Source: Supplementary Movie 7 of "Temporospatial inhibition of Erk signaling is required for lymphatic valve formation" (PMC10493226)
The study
The authors use transgenic reporter lines, electron microscopy, mutants and drug treatments in zebrafish to describe the valves of the lymphatic system and to ask how signalling inside lymphatic endothelial cells affects their formation.

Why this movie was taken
It is part of the basic anatomy of the tail, where the authors examine the caudal heart, a structure lying under the tail notochord, and its relation to nearby vessels. A large fluorescent tracer, 2,000 kDa Dextran-Rhodamine (5 mg/ml; shown in orange to yellow), was injected directly into the tail lymphatic vessels with an oil injector under a fluorescence stereomicroscope, to imitate lymph. Filming began immediately after injection. Single panel; printed labels mark the injection site (arrow), the caudal heart and the caudal vein. Brightness reports tracer, not a cell type. Scale bar 100 µm. Genotype, age of the fish and frame interval are not stated, and no clock is printed.

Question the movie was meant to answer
Where does tracer placed in the tail lymphatics go, and how does its distribution among the labelled structures change over time?

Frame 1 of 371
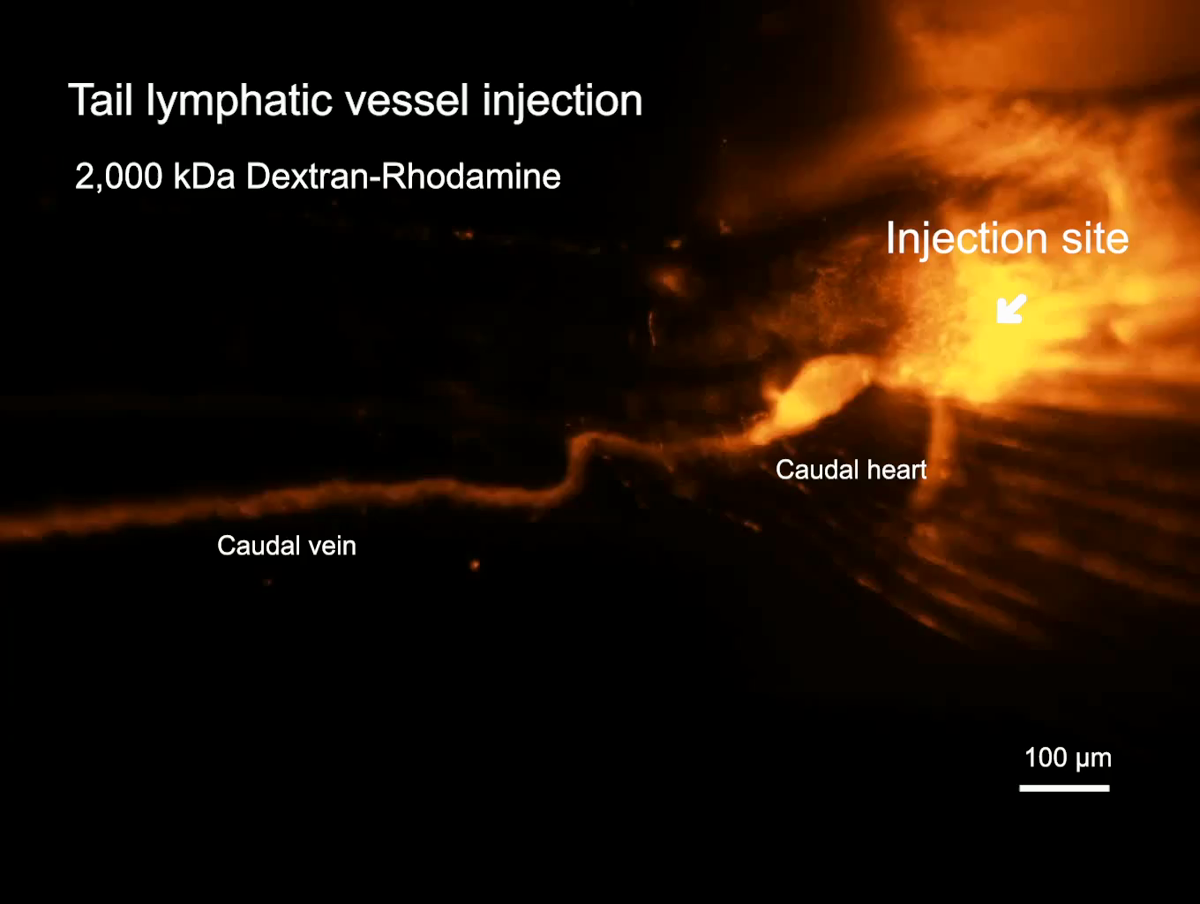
The system is the drainage end of the zebrafish tail, where lymphatic vessels lie close to the caudal heart, a small chamber under the notochord, and to the caudal vein, which returns blood toward the trunk. In other fishes such as eels, caudal hearts act as accessory pumps, filling from peripheral vessels and emptying into the caudal vein, with valves limiting backflow. The injection tests whether lymph here takes a similar route. At 2,000 kDa, dextran crosses intact endothelium poorly, so its path should mainly report open connections between lumens.

By this first frame the route is already loaded. The tail fin base around the injection site holds the largest pool, diffuse enough that some dextran has probably leaked into tissue, while streaks follow the fin rays. The caudal heart is filled as a sac roughly 150 µm long that narrows at both ends, toward the injected region and toward the vein. The caudal vein carries dimmer tracer along its winding course trunkward, consistent with dilution by unlabelled blood. Tracer has therefore probably passed from the lymphatics through the chamber into the vein, but one frame cannot show order, pumping or valve action, and injection pressure may have driven the initial filling.

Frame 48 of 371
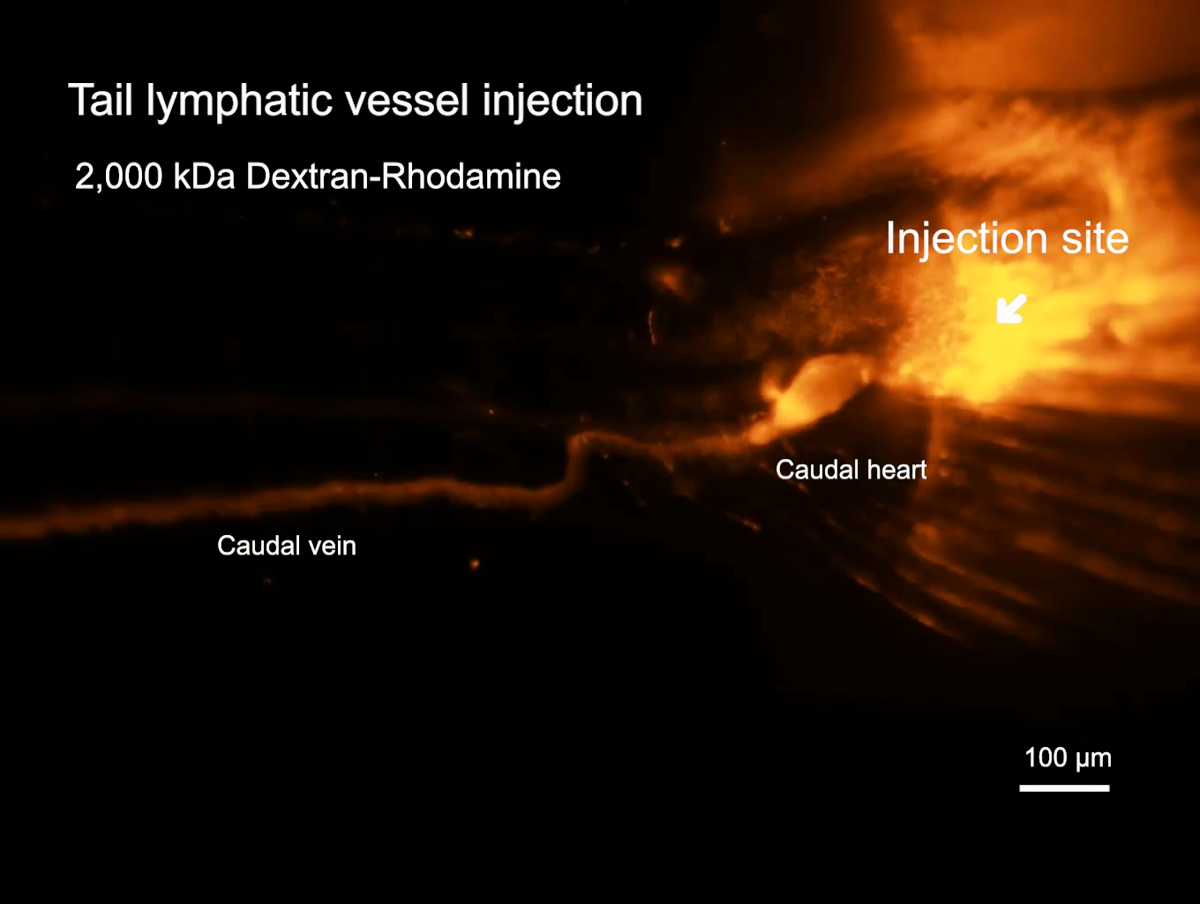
The tail drainage route is delivering tracer to the blood in pulses. The vein segment just beyond the caudal heart fills and clears about five times, every 6 to 11 frames, and each labelled slug starts at the chamber's small outlet and travels trunkward at roughly 40 µm per frame. Between slugs, unlabelled blood clears this segment right up to the outlet while the outlet itself stays loaded. Tracer therefore leaves intermittently, and in the draining direction. The chamber wall shows no measurable change in width, so the pump could be the chamber, the blood's own pulse acting on a gated junction, or both; valve leaflets are not seen.

Meanwhile the caudal heart starts to clear from its injection-facing end, with the venous end still full, as expected if tracer-poor fluid enters from the periphery. The vessel descending along the fin base, placed like the tail lymphatic that joins this chamber in reporter fish, loses its label much faster than nearby tissue, which favours drainage over bleaching. A faint vessel on the notochord side of the vein gains label and carries particles tailward, so it is probably the caudal artery bringing back recirculated dextran.

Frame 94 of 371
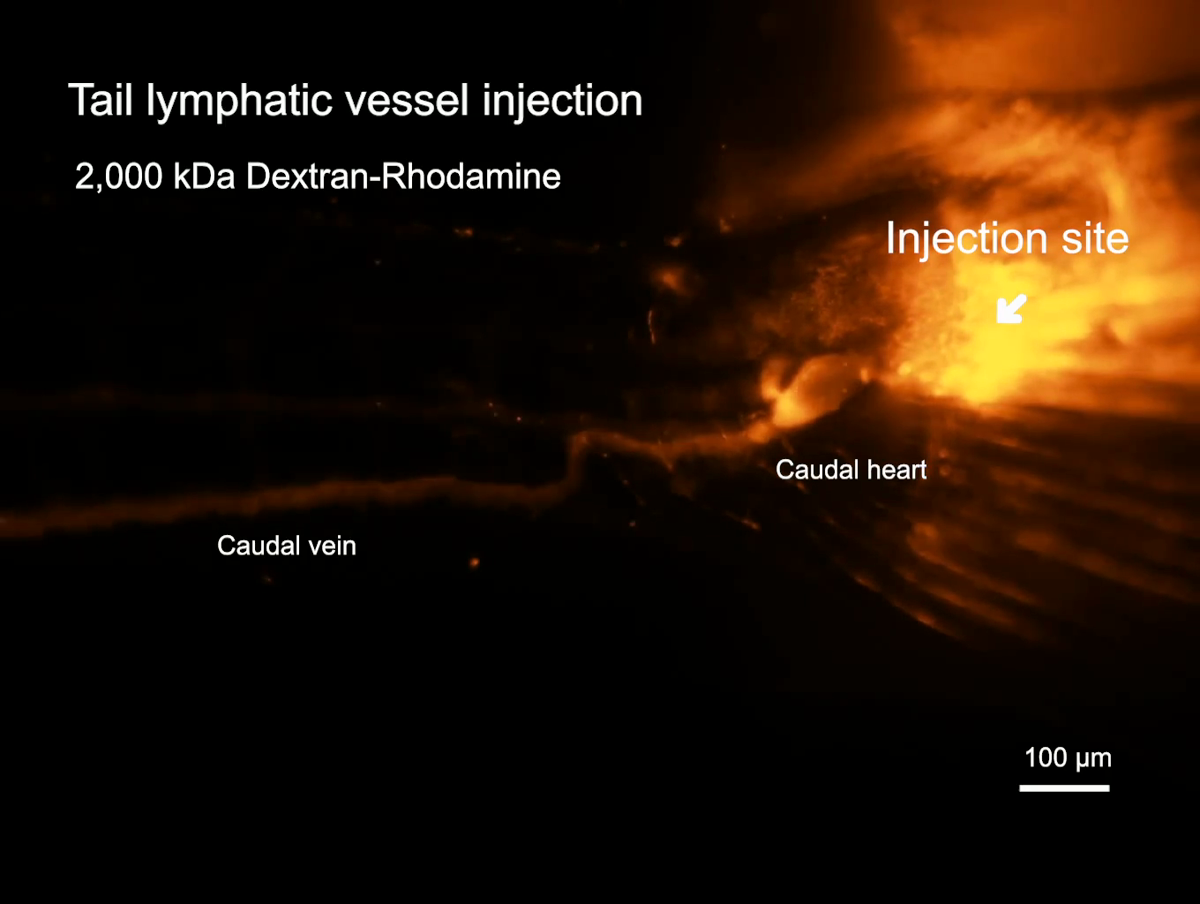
The caudal heart is washing out from its peripheral side. The boundary between dim and labelled fluid moves from the injection-facing half through the middle, while the venous end stays bright and the outline barely changes. A uniformly filled sac should look brightest where it is deepest, yet this one now has a dim centre and a brighter edge, so tracer-poor fluid is probably replacing labelled fluid in the core while some dextran lingers along the wall.

Ejection continues: slugs of tracer still leave the outlet every 7 to 9 frames and move trunkward along the vein, each weaker than those at the start because the chamber holds less. The chamber is therefore passing its contents on in pulses without any visible collapse of its wall.

The lobe on its notochord-facing side, near the venous end, grows from a short stub into a larger pouch. Its own signal rises while the sac beside it dims, so tracer is probably entering a side chamber or joining vessel rather than merely being unmasked.

The descending tail lymphatic has almost lost its label, and the caudal vein is dimmer but continuous between pulses. The injected pool is too bright to report losses.

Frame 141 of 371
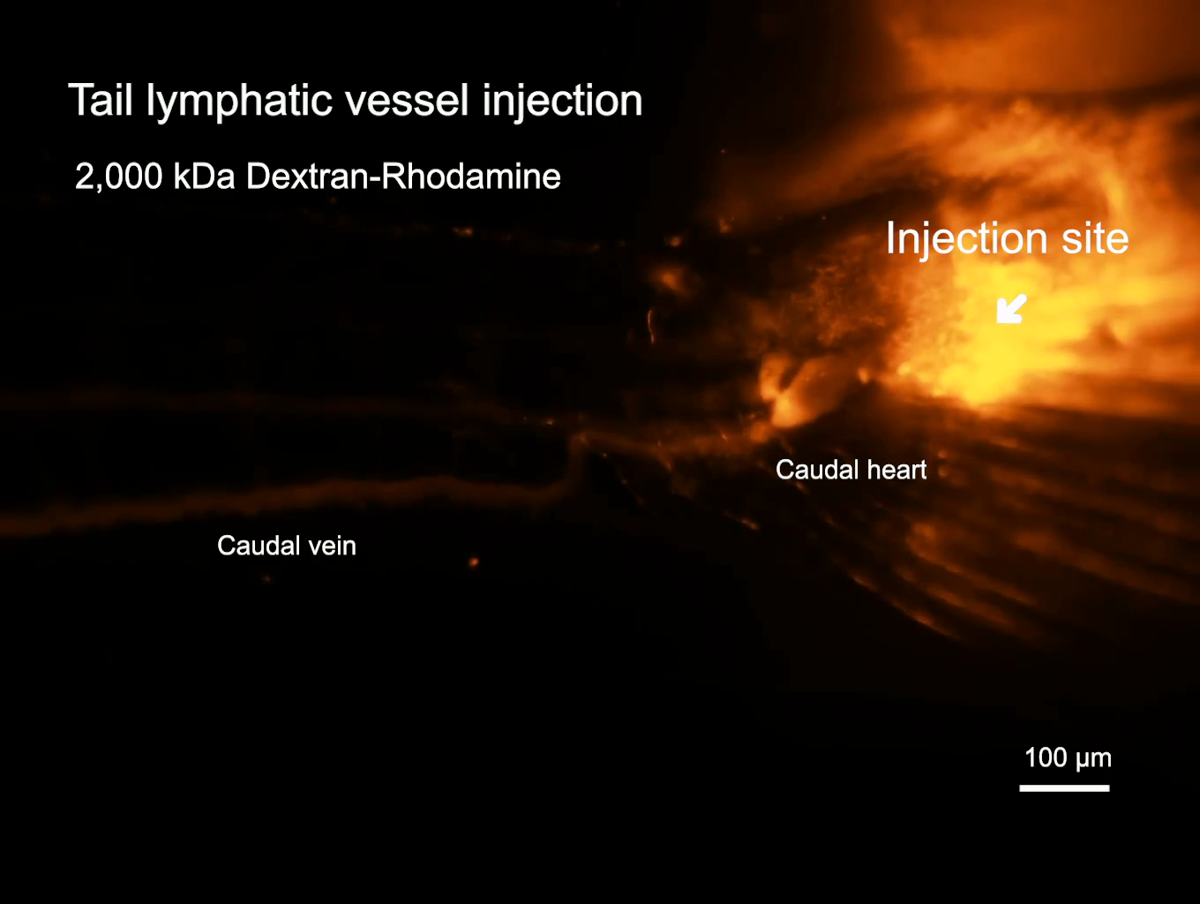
The caudal vein is now clearing because each pulse from the caudal heart carries less tracer. Slugs still leave the outlet every 10 to 12 frames, but they stand out less and the stretch just beyond it fades to a faint, patchy band. Labelled spots between the heart and the notochord keep their brightness, so bleaching is probably a minor contributor.

Several small particles cross the chamber between about frames 96 and 127. They can be followed from near its injection-facing end to the brighter venous end, which shows directly that fluid moves through the chamber toward the vein. The chamber's rim and injection-facing half become fainter, while the venous end and the notochord-facing lobe stay labelled, now separated by a sharper cleft.

The faint vessel on the notochord side of the vein holds its signal as the vein dims, and its particles run tailward, opposite to those in the vein. That direction, and the artery's position beside the vein in reporter fish, support the caudal artery carrying recirculated dextran. The injected pool looks unchanged, so much of the dextran probably remains outside the draining route. Wall contraction and valve leaflets are not resolved.

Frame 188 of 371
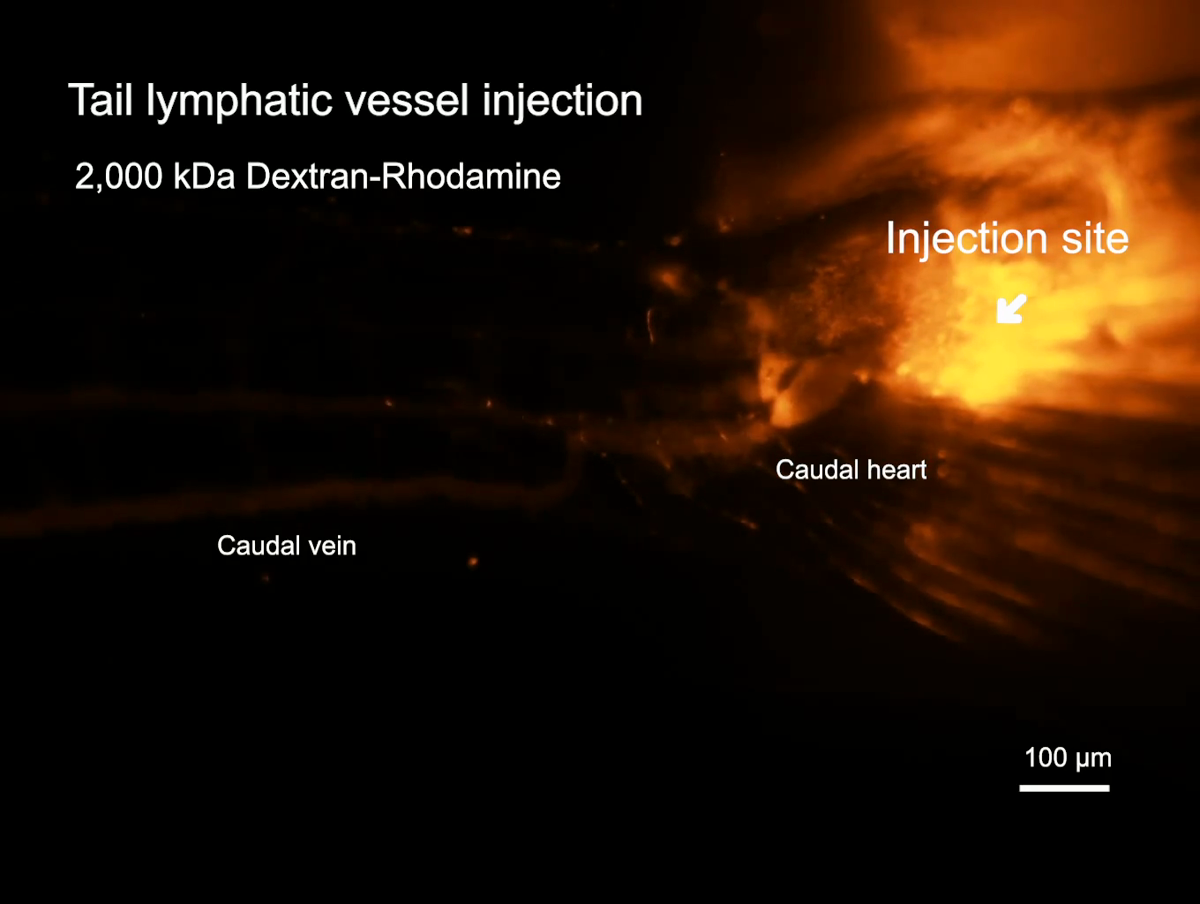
Tracer is now advancing beyond the caudal heart on its notochord side while the chamber itself keeps clearing. The label reaches the lobe's tip first, then a patch just past it, then a spot farther toward the notochord, and a small particle in the lobe creeps about 10 µm away from the chamber. Neighbouring tissue texture stays equally sharp, so a focus shift is an unlikely explanation. The lobe is therefore probably the mouth of a branch that is filling outward from the chamber, perhaps a lymphatic loaded backward by injection pressure; in reporter fish from the same study, lymphatic branches lie between this chamber and the notochord. Leakage into tissue is still possible.

The chamber's venous end holds the most tracer within the sac, but the outlet and the vein beyond it are fainter. Pulses still leave every 7 to 10 frames with only a small rise above background, so each delivers little dextran to the blood.

The caudal artery beside the vein keeps its signal, and the bright spots along it are particles travelling tailward in blood. Tissue spots remain bright, again favouring washout over bleaching. Wall contraction and valve leaflets are not resolved.

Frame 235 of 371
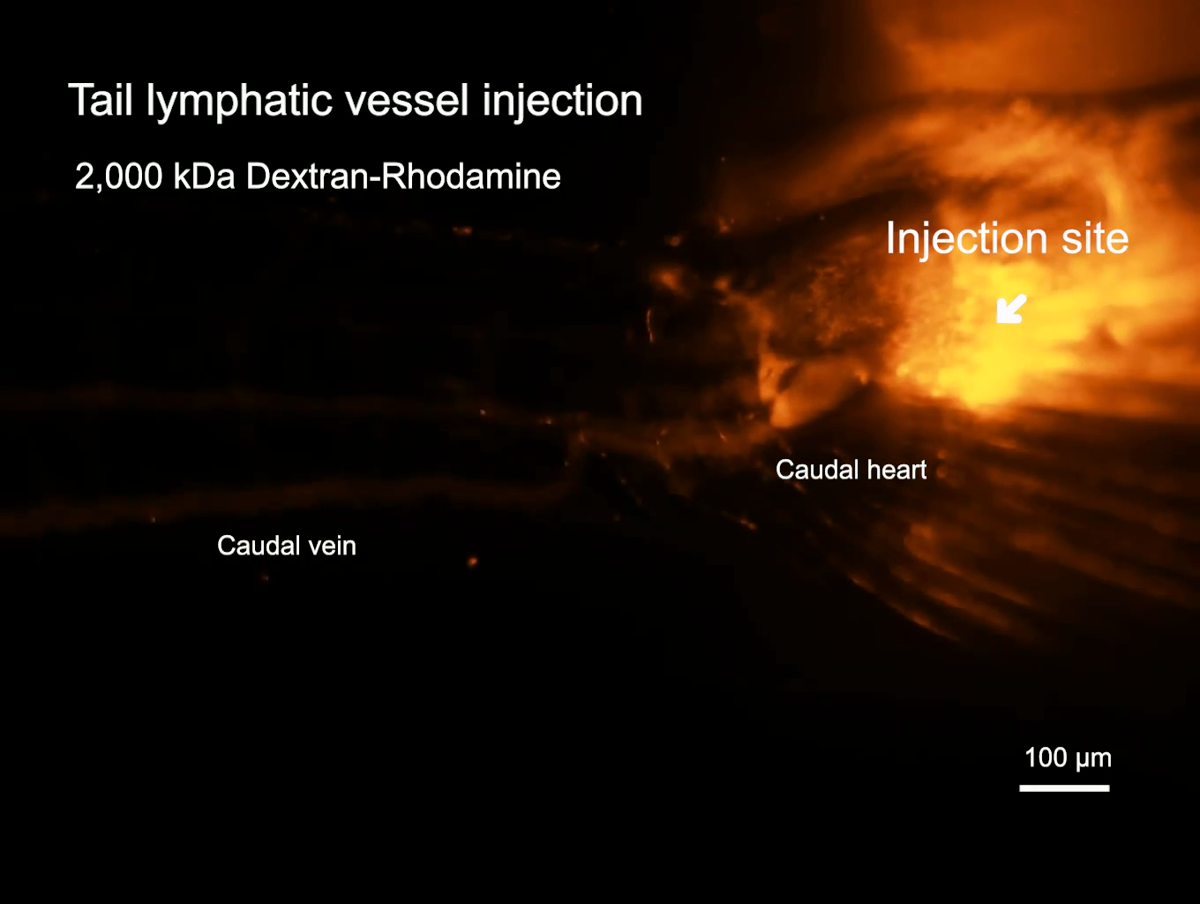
A fresh bolus of tracer is passing through the caudal heart from the periphery toward the vein. The injection-facing half brightens first, peaking near frame 215, the middle follows near frame 225, and the venous end stops fading and recovers by the end of the interval. Mixing alone would not produce this order, so labelled fluid has entered again from the injected side. The vein just beyond the outlet also brightens modestly, by about 15%, from roughly frame 228, as expected if some of this bolus is ejected. The washout was therefore not a steady decline, and individual output pulses are now too faint to time well.

The tissue between the chamber and the notochord now shows a route instead of an isolated patch. The lobe narrows into a labelled strand that runs through the patch, and the label reaches the spot at its far end. A vessel joining the chamber is more likely than simple leakage, and its filling continues to run outward from the lobe, although nothing here shows whether this is its normal direction.

The caudal vein stays faint but continuous, and bright particles travel trunkward along it with the blood. The injected pool is unchanged; wall contraction and valve leaflets are not resolved.

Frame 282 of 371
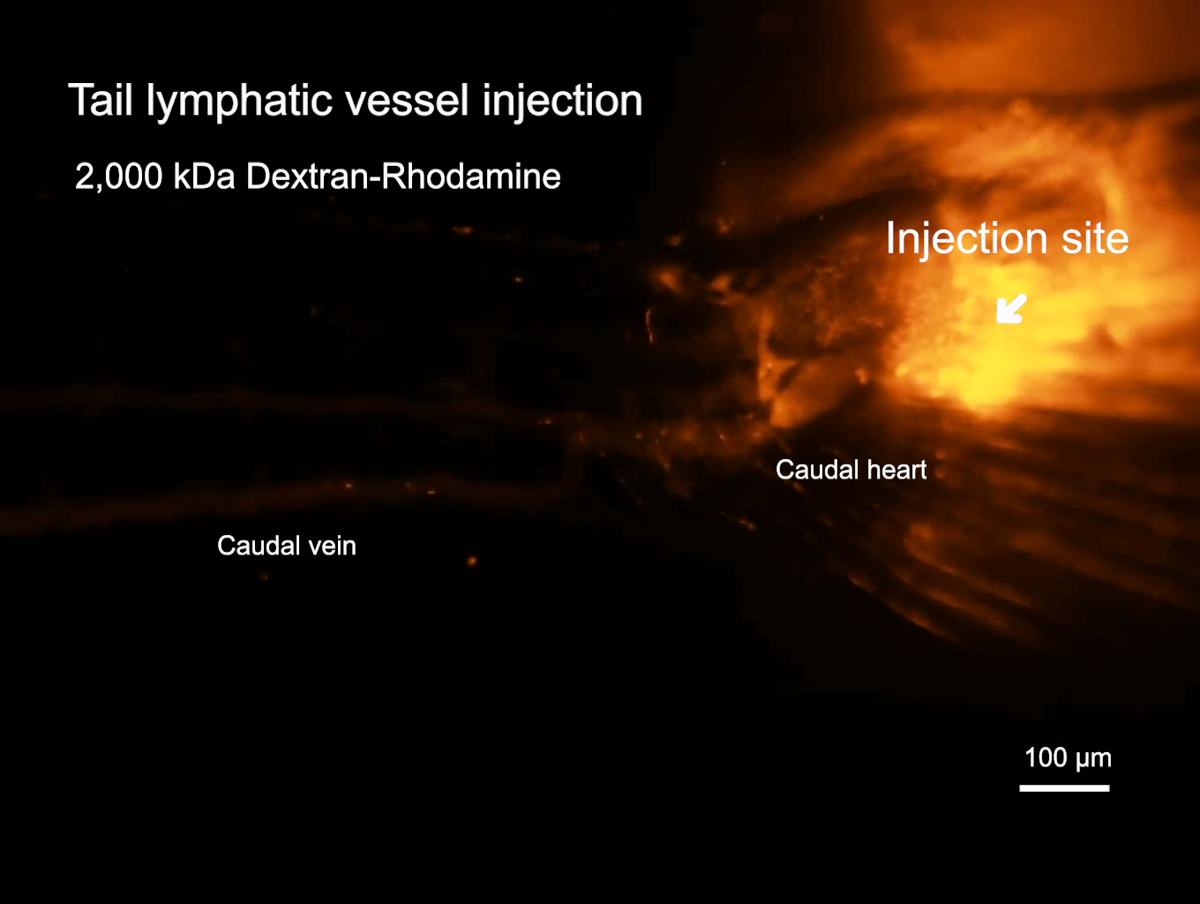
The caudal heart is clearing again as the tail of the second bolus moves on. Its injection-facing half and middle dim most, while the venous end loses little and once more stands out, so the regain seen before was a passing delivery of tracer from the periphery. The vein beyond the outlet still brightens slightly every 7 to 12 frames, a faint continuation of the pulsed output.

The branch on the chamber's notochord-facing side looks more like a vessel: the strand rising from its lobe becomes a narrower, better-defined channel, the diffuse label beside its upper part fades slightly, and label reaches a little farther at its far end. Leaked dextran would be expected to spread and blur, so a tube-like lumen joining the chamber is favoured. A particle inside the lobe hardly moves, which suggests slow flow in this branch.

The caudal vein stays faint but continuous. Several bright particles, probably tracer clumps or labelled cells, are carried trunkward along it, so the vessel is still perfused even though little dissolved dextran reaches it. The injected pool looks unchanged, and neither wall contraction nor valve leaflets are resolved.

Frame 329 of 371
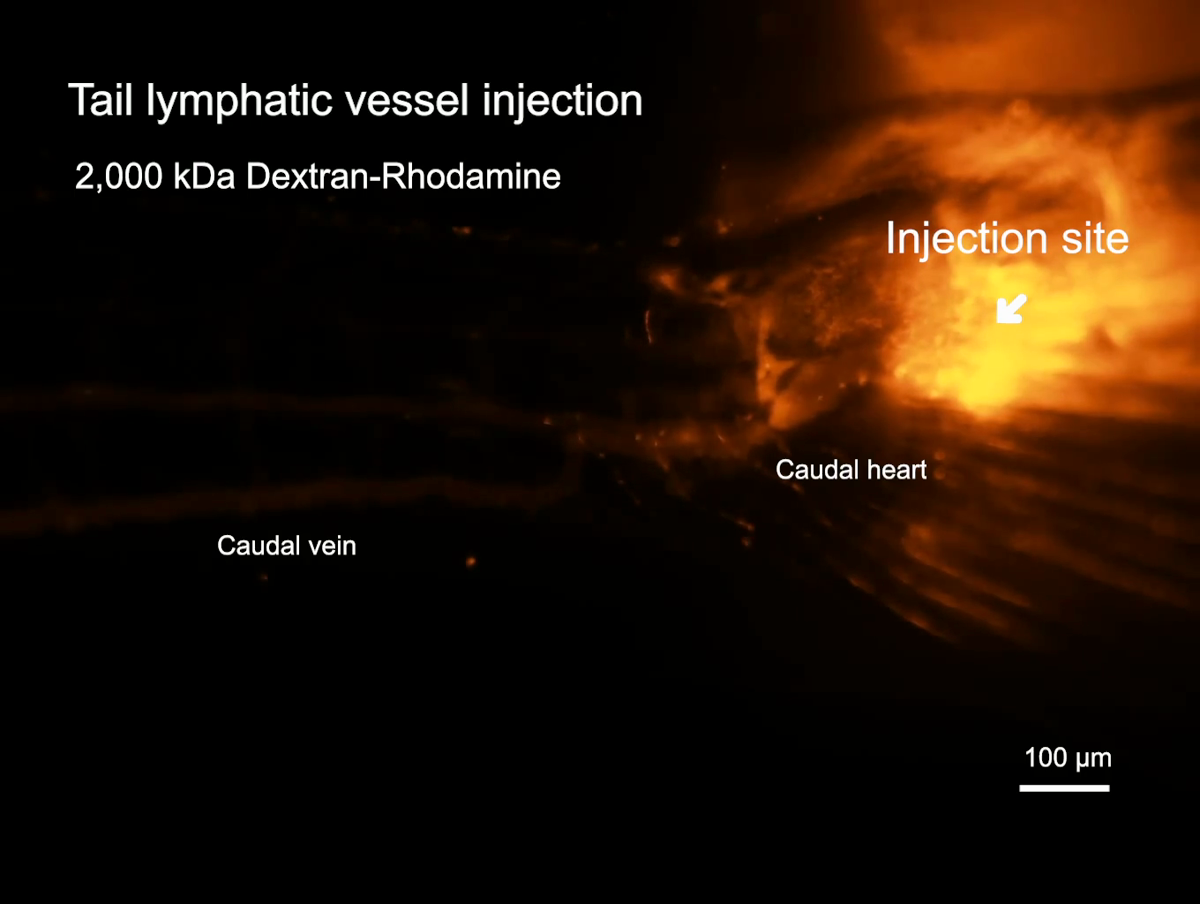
The caudal heart is moving its contents in steps. Two bright particles, probably tracer clumps or labelled cells, detach from the entrance one after the other, near frames 294 and 307, and travel along the chamber toward its venous end at about 1 to 1.5 µm per frame. They speed up and slow down together roughly every 7 to 12 frames, and the vein beyond the outlet tends to brighten a frame or two after each surge. Flow through the chamber and output to the vein therefore share one rhythm. This fits pulsatile drainage, but whether the chamber contracts or is driven by the circulation cannot be told, since its outline stays put. The particles crawl compared with those in the vein, as expected in a wide chamber emptying into faster blood.

The injection-facing half and middle keep fading and the venous end holds the most tracer, so fluid carrying less dextran is still displacing labelled fluid toward the vein. The larger spot at the entrance remains, probably stuck there.

The notochord-facing lobe and its strand lose less signal than the sac, so that branch exchanges more slowly. The vein stays faint but continuous, and its earlier cluster of particles has been carried on.

